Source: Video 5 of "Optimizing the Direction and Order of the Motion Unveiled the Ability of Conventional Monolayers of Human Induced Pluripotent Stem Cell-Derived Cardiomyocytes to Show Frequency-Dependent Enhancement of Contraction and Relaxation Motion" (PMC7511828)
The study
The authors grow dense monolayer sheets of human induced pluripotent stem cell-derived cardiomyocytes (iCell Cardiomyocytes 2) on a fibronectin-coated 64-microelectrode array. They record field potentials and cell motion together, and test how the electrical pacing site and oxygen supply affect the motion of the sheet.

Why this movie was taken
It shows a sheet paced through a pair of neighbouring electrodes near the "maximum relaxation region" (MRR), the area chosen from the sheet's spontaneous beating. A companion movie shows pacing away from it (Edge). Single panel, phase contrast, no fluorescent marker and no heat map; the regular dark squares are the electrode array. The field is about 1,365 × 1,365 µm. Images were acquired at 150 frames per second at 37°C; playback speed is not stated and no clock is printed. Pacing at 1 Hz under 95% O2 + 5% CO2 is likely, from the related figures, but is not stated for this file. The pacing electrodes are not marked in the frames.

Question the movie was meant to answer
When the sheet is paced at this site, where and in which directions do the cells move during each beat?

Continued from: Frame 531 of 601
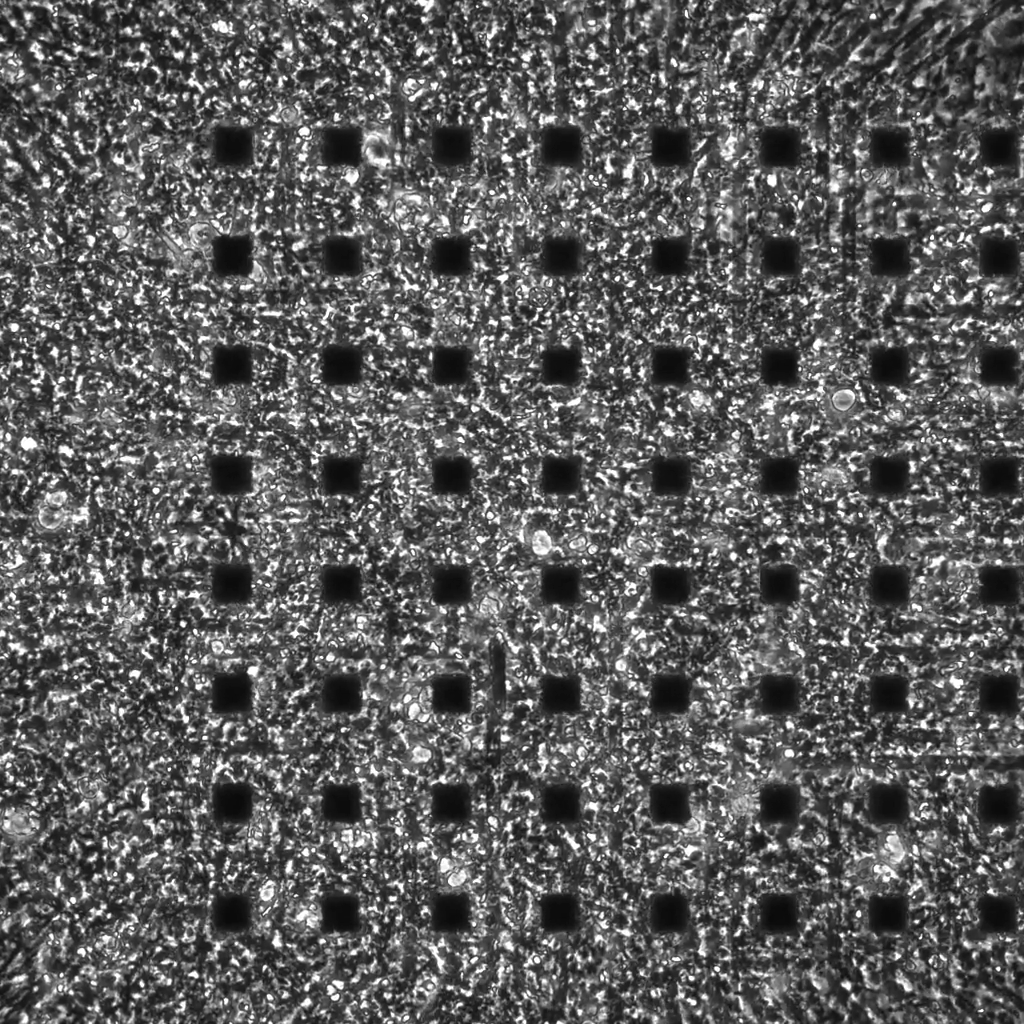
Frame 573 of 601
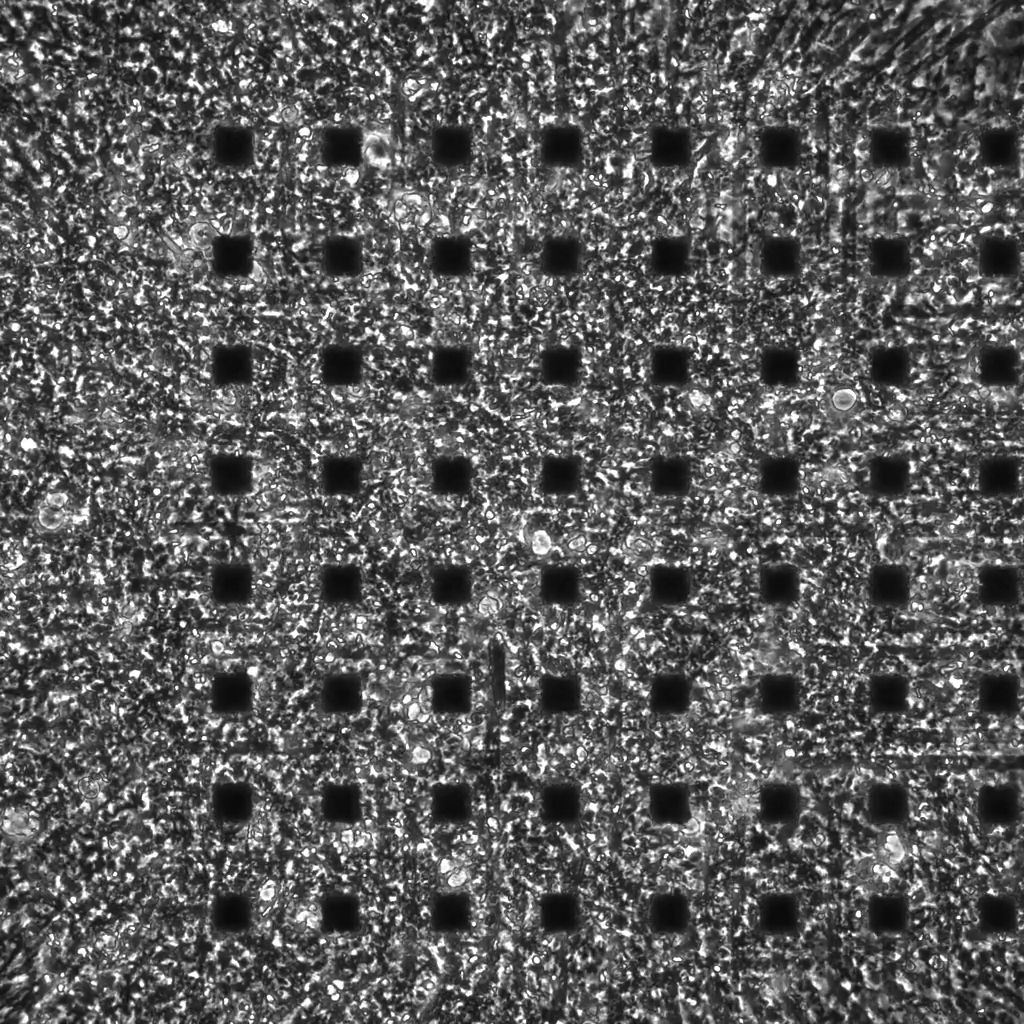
The sheet completes its fifth beat and returns to mechanical diastole. The central and lower tissue first swings farther past rest, reaching its outward limit near frame 543 at a median displacement of 0.7 µm across the field, with left-margin bodies about 0.7 µm outside their places. It then comes back, and from about frame 561 the cells are within 0.1 µm of rest. At frame 573 the bright body at the centre, the left-margin bodies, the far-side tissue and the upper array all sit where they did in earlier rests.

This final return probably marks the loss of the last uneven force: once every region has relaxed, passive elasticity and adhesions set a single equilibrium. A new activation is unlikely, because the sheet does not gather inward. Cytosolic calcium is probably low again while the sarcoplasmic reticulum refills unseen.

After five similar beats the resting position has not drifted by a measurable amount. Shortening of the order of micrometres is therefore fully elastic on this time scale, with no sign of detachment or fatigue. With onsets every 120 frames, the next would be due near frame 601.

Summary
The sheet beats five times, as one mechanically coupled tissue. Contractions begin near frames 1, 121, 241, 361 and 481, exactly 120 frames apart to within the sampling. In each, the whole field gathers inward within about 8–16 frames (median displacement 1.5 µm, about 3 µm in the most mobile tissue), holds that shortening for about 20 frames, relaxes in two steps, and rests for about 40 frames, within 0.1 µm of the same position. Matched phases agree to about 0.1 µm between beats, so there is no visible alternation, missed beat, slip or drift. In cardiomyocytes generally, calcium engages cross-bridges and its removal lets stretched cells and adhesions recoil; here only displacement is visible.

Clock time is uncertain. The cycle would be 1 s at the likely 1 Hz, or 0.8 s if every acquired frame was kept. Movement advances in short straight steps of about four frames, as if interpolated from sparser images, so the electrical wave cannot be timed.

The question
Cells move in all regions, not only at the centre. In the first 8 frames they converge near the sixth electrode column from the array-free margin, in the upper half of the array: central cells move about 2.4 µm away from that margin, left-margin cells toward the array, far-side cells back toward the middle, and upper-array cells downward. Convergence then passes to near the second column as central cells are dragged about 3 µm toward the array-free margin. Upper-array cells move up to 2.7 µm and far-side cells up to 3.4 µm. During relaxation all sides move outward. Recoil is fastest in the central and lower-central tissue, which overshoots rest by 1–2.5 µm away from the array-free margin before returning. The heat-map movie of spontaneous beating also shows its fastest relaxation there, so this is probably the MRR.

In the Edge movie the early convergence near the sixth column is absent, and the centre does not first move away from the array-free margin. Peak contraction looks alike in both, while the late outward swing is larger with Edge pacing. The pacing site therefore probably changes the first and last parts of the motion more than the peak. The electrodes used are not marked, and this is one sheet.

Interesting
First, the central cells reverse twice in each beat while total shortening is steady or falling. Similar multiphasic motion occurs in hiPSC-cardiomyocyte sheets on rigid surfaces despite uniform action potentials, and was modelled as unequal force between coupled cells (PMC9299844). I am moderately confident that this applies here. Repeating the experiment on a soft substrate, with calcium imaging, would test it.

Second, the early convergence may show cells near the pacing electrodes shortening first and pulling in those activated later. Confidence is low to moderate: conduction near 9 cm/s (PMC7844414) would cross the field in about 15 ms, leaving only a small delay to act on. Field-potential activation maps beside the displacement onset, at the original frame rate, would decide.

Third, the five beats are nearly identical. Stable one-to-one capture would do this, but so would a clip repeated by the editor; a heat-map movie of MRR pacing shows a longer rest after similar motion. The file therefore cannot be used for beat-to-beat variability, or for the rate, without the original timestamps.

